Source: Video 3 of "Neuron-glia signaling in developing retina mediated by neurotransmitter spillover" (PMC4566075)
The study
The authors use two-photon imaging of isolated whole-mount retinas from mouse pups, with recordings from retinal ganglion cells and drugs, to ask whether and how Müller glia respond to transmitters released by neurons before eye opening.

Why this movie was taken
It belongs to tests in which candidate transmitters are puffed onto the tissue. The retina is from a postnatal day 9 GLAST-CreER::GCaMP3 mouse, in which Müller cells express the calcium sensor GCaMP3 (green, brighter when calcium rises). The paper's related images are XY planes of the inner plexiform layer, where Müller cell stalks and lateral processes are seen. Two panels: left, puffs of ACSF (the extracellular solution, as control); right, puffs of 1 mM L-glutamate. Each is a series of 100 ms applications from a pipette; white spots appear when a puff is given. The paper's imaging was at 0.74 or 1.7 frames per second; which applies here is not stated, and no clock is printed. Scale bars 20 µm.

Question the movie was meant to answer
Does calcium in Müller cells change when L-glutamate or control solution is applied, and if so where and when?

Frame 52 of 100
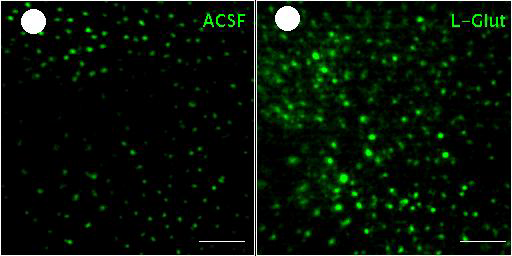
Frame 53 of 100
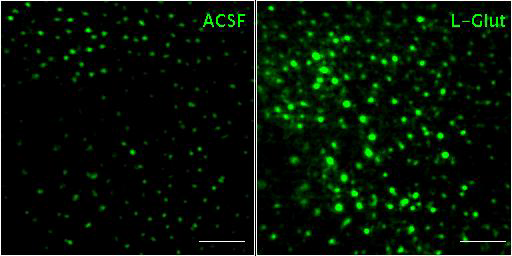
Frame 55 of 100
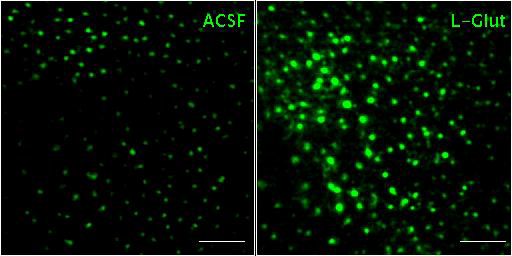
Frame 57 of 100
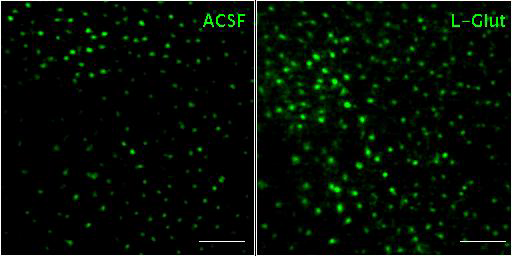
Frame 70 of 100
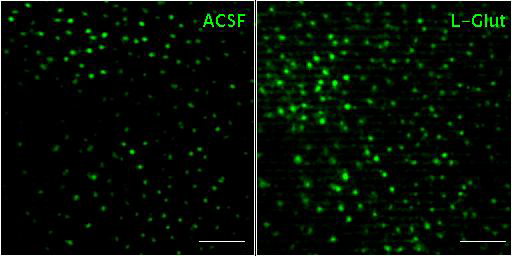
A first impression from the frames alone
Stalks near the jet's origin peak later than stalks farther away, and the order repeats. In the frames, after puffs 2 and 3 stalks away from the bright group brighten and fade first, while stalks in the group and along its edge peak later. The stalks are pushed outward from a point just off the group, so simple diffusion from there would predict the opposite order. After puff 1 the pattern is weak. Inference: distant cells may be reached by a surface flow of glutamate or a fast neuronal relay. The group may instead be cut at a different depth of the inner plexiform layer, have slower store-dependent signalling, or simply be freed from the push later. Smear lasts longest in the group, so recoil is a serious rival for onset. It is a weaker rival for the later fading of stalks that are already round.

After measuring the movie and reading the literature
"Far-first" glial order follows image row, not distance
In one retina puffed three times with glutamate, Müller cell stalks low in the picture seem to light up before those in the bright upper-left group, but the order goes with picture row and not with distance from the jet, and the microscope's line-by-line scanning probably accounts for much, though not all, of it.

The claim that far cells answer before near ones needs a known source, a distance effect and timing free of scan and push. The source can only be placed roughly, the distance effect is absent, and arrival of glutamate was never measured. The interpretation is therefore not supported.

What is seen: in 3 of 3 puffs, in one retina, stalks low in the field rise before the bright upper-left group and fade before it. Each stalk's lateness repeats between puffs (rho 0.44-0.56, n=59-69). The effect is weakest in puff 1.

The smear points back to a place below the group in 3 of 3 puffs, though each fit alone is no better than in quiet frames. Among 81 stalks, distance from there does not predict rise or peak. Image row does, about half a frame per 100 pixels, though it explains only about a quarter of the variance. In the same rows, far-side stalks rise no earlier than the group in any puff.

Scanning is my leading account, at 55-60%. Lines fill most of each frame, and if scanned downward simultaneous responses would appear earlier low in the picture by about 0.33 frame per 100 pixels; a simulation recovers that. Rise slopes agree in puffs 1 and 2 but not puff 3 (-0.27, -0.44, -0.73). The control panel shows a matching one-frame offset in 1 of 3 puffs. Scan direction is inferred.

Several results go against it. A fixed lag should not grow from puff to puff. After correction lower stalks still lead in 2 of 3 puffs. The few unsaturated stalks show a larger gap than scanning allows. The glutamate panel shows no mid-scan step. Video 2, the only other puff movie, gives intervals that all include zero, with 10 of 12 estimates of opposite sign.

Recoil may supply the rest: the group dims most at the marker in the two puffs where a lead survives, and the movie is smoothed over neighbouring frames. A depth difference of the group cannot be tested here. Removing stalks already rising before the marker leaves the row trend in puffs 2 and 3, not clearly in puff 1.

Later fading nearer the jet is seen pooled (rho -0.35, p=0.001) and in 2 of 3 puffs. Lingering glutamate would explain it; that cause is untested.

Figure 3 of the paper gives averages and amplitudes, not order. The nearest other opened paper, PMC8806189, times stalks against lateral processes. Nothing here is established as new.

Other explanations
A. Recoil/defocus as main cause, about 20%. For: group falls to -0.45 and -0.41 of its response at the marker in puffs 2 and 3 (-0.17 in puff 1), the two puffs where a lead survives scan correction. Against: does not readily explain late decay in round stalks. Not tested: no still-tissue puff.
B. Depth or cell difference of the group, about 10% as main, more as contributor. For: group term +0.24 [-0.03,0.50] on rise and +0.23 [-0.02,0.50] on peak; later decay in same rows, 3 of 3 puffs. Against: intervals include 0; late decay also fits nearness to the jet. Depth not measurable here.
C. Neuronal relay or surface flow reaching far cells first, about 5%. For: residual lower lead in 2 of 3 puffs; response is largely AMPA-dependent in the paper. Against: no distance effect on rise or peak; far-side stalks do not lead the group in the same rows in 0 of 3 puffs at significance. Not tested: no blocker movie.
D. Pre-puff rises as main cause, under 5%. 3, 6 and 4 stalks were up before the marker, some of the puff 2 ones in the group. Removing them and the lower-left cluster leaves rise slopes -0.20, -0.41, -0.68; puff 1 then includes zero.
E. Display clipping, under 5%. Order remains in unsaturated stalks, few in number.
F. Chance. Repeat across puffs argues against.

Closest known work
Nearest opened: PMC4566075 (source; same puff; averages and amplitudes, no within-field timing in what I read). PMC8806189 (opened, passages): P9-P12 Müller glia, stalk transients lag lateral processes during waves; glutamate given by iontophoresis. Same cells and a timing difference, but between compartments, not across distance.
PMC7255799 (opened, passages): models glutamate diffusion and uptake at synaptic scale; background only.
Not opened, abstract openings only: PMC5640625 (astrocyte calcium waves spreading from a stimulated site, in culture); PMC6201912 (image warp from motion within raster frames).
Left as new: nothing established. A small unexplained lead of lower stalks in 2 of 3 puffs of one movie remains. Six searches found no far-first puff response in Müller cells.

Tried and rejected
All-spot timing (177 spots) gave weak row and column trends, with no row trend in rise or peak in puff 1; replaced by stalks of amplitude >35. Tile correlation showed only that displacement persists. Row-band motion in the glutamate panel gave no mid-scan step, so scan lag was not confirmed there. ACSF step timing was clear in 1 of 3 puffs and unusable in lower bands. Upper against lower at matched columns: rise earlier low in 2 of 3 puffs (p 0.097, 0.0002, 0.014). Clipping, pre-puff rises and chance do not account for the order.

